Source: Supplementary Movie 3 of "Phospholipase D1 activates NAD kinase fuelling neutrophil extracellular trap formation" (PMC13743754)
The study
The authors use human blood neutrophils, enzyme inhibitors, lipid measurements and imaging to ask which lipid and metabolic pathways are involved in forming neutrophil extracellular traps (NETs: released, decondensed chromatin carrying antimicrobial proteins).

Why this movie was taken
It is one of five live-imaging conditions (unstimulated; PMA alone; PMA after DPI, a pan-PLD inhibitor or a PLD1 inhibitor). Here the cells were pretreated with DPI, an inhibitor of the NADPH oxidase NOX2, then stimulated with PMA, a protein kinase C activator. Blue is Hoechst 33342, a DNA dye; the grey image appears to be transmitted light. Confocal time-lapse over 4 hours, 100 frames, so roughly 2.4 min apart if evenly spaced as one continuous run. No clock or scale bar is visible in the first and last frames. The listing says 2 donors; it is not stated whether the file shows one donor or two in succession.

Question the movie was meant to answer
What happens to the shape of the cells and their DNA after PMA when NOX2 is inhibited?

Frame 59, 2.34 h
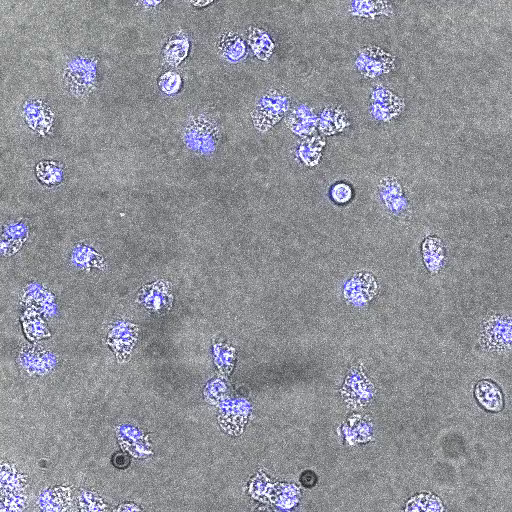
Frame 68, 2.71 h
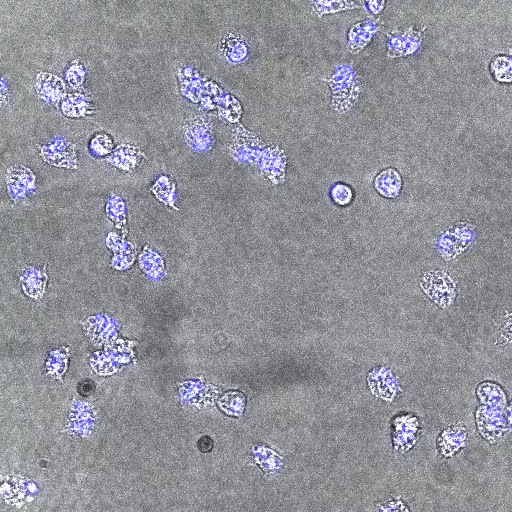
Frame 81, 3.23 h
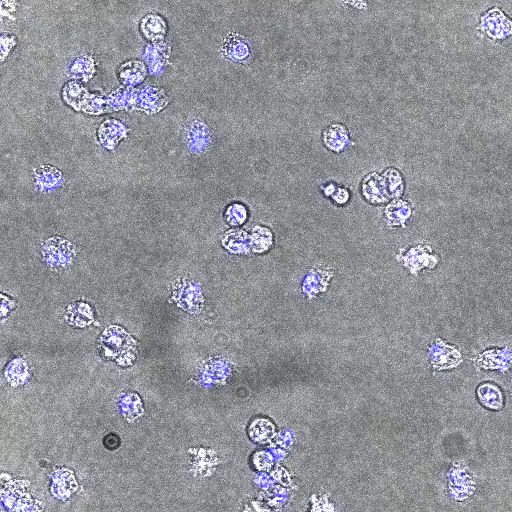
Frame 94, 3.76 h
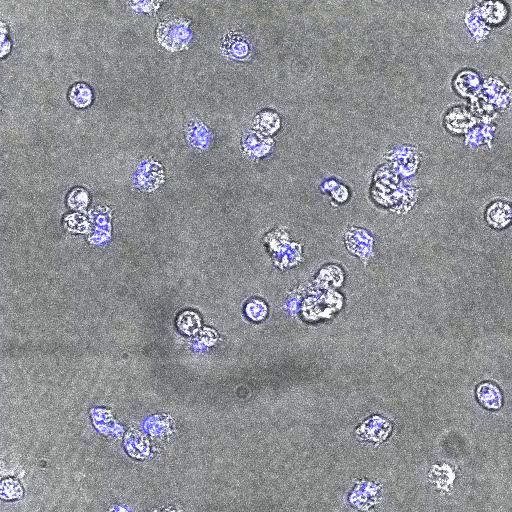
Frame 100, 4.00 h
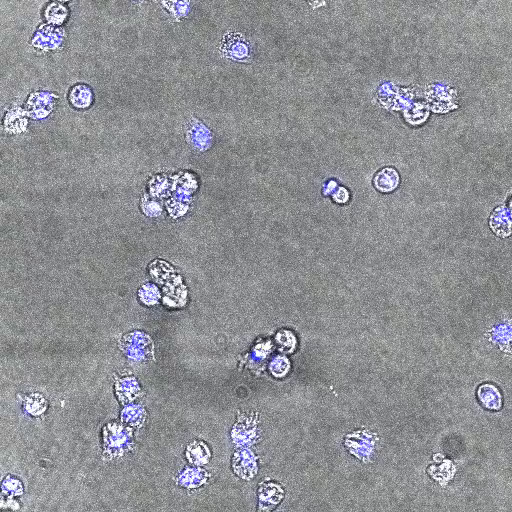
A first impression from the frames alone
Fringed neutrophils haul smooth, unspread neutrophils and drop some of them. Seen: round smooth cells move only while pressed against fringed, shape-changing neighbours. Between about 3.76 and 4.00 h, crawlers cover a smooth pair; one member leaves with them (over 30 µm by my earlier measurement) and its near-identical partner stays in place. A round refractile cell was also carried to the centre and stopped once its neighbours left. Known: neutrophils crawl by actin-driven protrusion, and PMA activates beta2 integrins. Inference: cells that stop spreading keep cell-cell adhesion but lose substrate grip, so still-active cells redistribute them. I know of no description of this as a feature of oxidase-inhibited neutrophils. It would affect any motility or clustering measure that treats every moving cell as a crawler.

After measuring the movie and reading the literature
Crawling neutrophils carry rounded neighbours and drop some
In one movie of human neutrophils with their oxidant burst blocked, two round cells that sat still when alone travelled tens of micrometres while touching crawling neutrophils, and one of them left its near-identical partner behind.

What is missing comes first. I did not track partner cells, so whether smooth cells follow their partner's steps is untested; so are grip, adhesion molecule and viability. One observation contradicts the strict claim: a refractile round cell slid about 10 µm per frame around frames 39-42, clearly untouched in two of three intervals, while loose dark bodies drifted the same way.

Within those limits, carrying is seen. In Movie 3 the detector finds about 1 smooth round object early and up to 18 late. A smooth pair lay almost still through frames 86-92. Fringed cells arrived; by frame 98 there was a chain of crawler, smooth cell and partner, which then parted. One smooth cell travelled 35 µm in 12 minutes while its partner ended within 1 µm of its former place. Which twin left is inferred through overlap. The refractile cell was still when alone at frames 51-53 and moved about 75 µm by frame 70, mostly beside neighbours. With one crawler and round cell in the PLD1-inhibitor movie, this makes three carriages in two of five movies, and one drop.

Across Movie 3, contacted steps are larger: median 5.5 µm (112 steps, 74% over 2 µm) against 0.57 µm when isolated (71 steps, 1% over 2 µm). But 49 isolated steps come from one stuck body, tracks are fragments, and 26% of contacted steps are at or below 2 µm, so contact does not suffice. Steps tend to point towards the neighbour, but they do in Movie 4 as well, so I do not use this as evidence for pulling. In Movie 5 the contrast is not significant (p=0.44). Unstimulated cells are static with or without contact; PMA alone shows no contrast, though those movies were viewed at only eight frames.

The best explanation is passive transport by crawling neighbours through cell-cell contact. Drift, contact-triggered self-propulsion and capture of dying cells are not excluded. A feature of oxidase inhibition it is not, on present evidence: one of the three carriages occurred under a different inhibitor.

The passages of the paper, supplement and review file that I read use the movies only to confirm inhibitor effects; Supplementary Fig. 2 shows fixed cells. The nearest paper opened shows human neutrophils transporting bacterial microcolonies at the uropod. What remains new is the cargo: rounded neutrophils, in three followed carriages. Its practical value is as a caution for motility and clumping measurements.

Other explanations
1. Drift/convection. Seen for the refractile cell at f39-42, with loose dark bodies moving the same way. It may add to that cell's later path. Against it for the pair event: the partner and a stuck body stay put. But both may be attached, and no loose tracer was reliably detected in f83-100, so flow is not directly excluded. About 12% as main cause.
2. Contact-triggered self-propulsion of the smooth cell. The carried cell deforms at f96-98; no traction or membrane marker. It looks round again at f99. About 13%.
3. Identity swap under overlap at f94-97: about 10% for which twin left; a smooth cell leaving and one remaining is still seen.
4. Capture of dying neutrophils (efferocytic adhesion). No death marker. A subtype of the main explanation, not a competitor; cannot tell.

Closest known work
Nearest opened: PMC3174955 (passages). Human neutrophils on glass carry Neisseria microcolonies at the uropod and can pull them off epithelial cells and take them away. Same: a crawling human neutrophil transports an adherent cargo. Differs: bacterial cargo, pilus bond, no PMA or inhibitor. Left as new: rounded neutrophils as cargo, and a partner dropped, in three followed carriages.
Search openings only, not opened: PMC4965216 (CD13 and homotypic neutrophil aggregation); PMC8298094 and PMC7372224 (swarming); PMC7184738 (swarms on Candida); PMC8614658 (DPI and NETs). Openings describe adhesion, clustering or NETs, not carrying.
Nine title/abstract searches found no report of neutrophils towing rounded neutrophils; such an incidental sight may sit in texts or movies that these searches do not reach.

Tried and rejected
Detector threshold 8 fired on fringed cells; raised to 16. 'Smooth-only contact' class in Movie 3 set aside: 8 links, median 5.64 µm, thought to reflect missed neighbours; taken at face value it would go against a need for fringed contact. Direction bias withdrawn as evidence for pulling, because Movie 4 shows it too. NOX2-specific effect rejected. 'Moves only when touched' rejected as absolute. Two runs printed nothing and were replaced by checks. In Movies 2 and 4 the detector may also pick spread, NETotic or floating bodies.

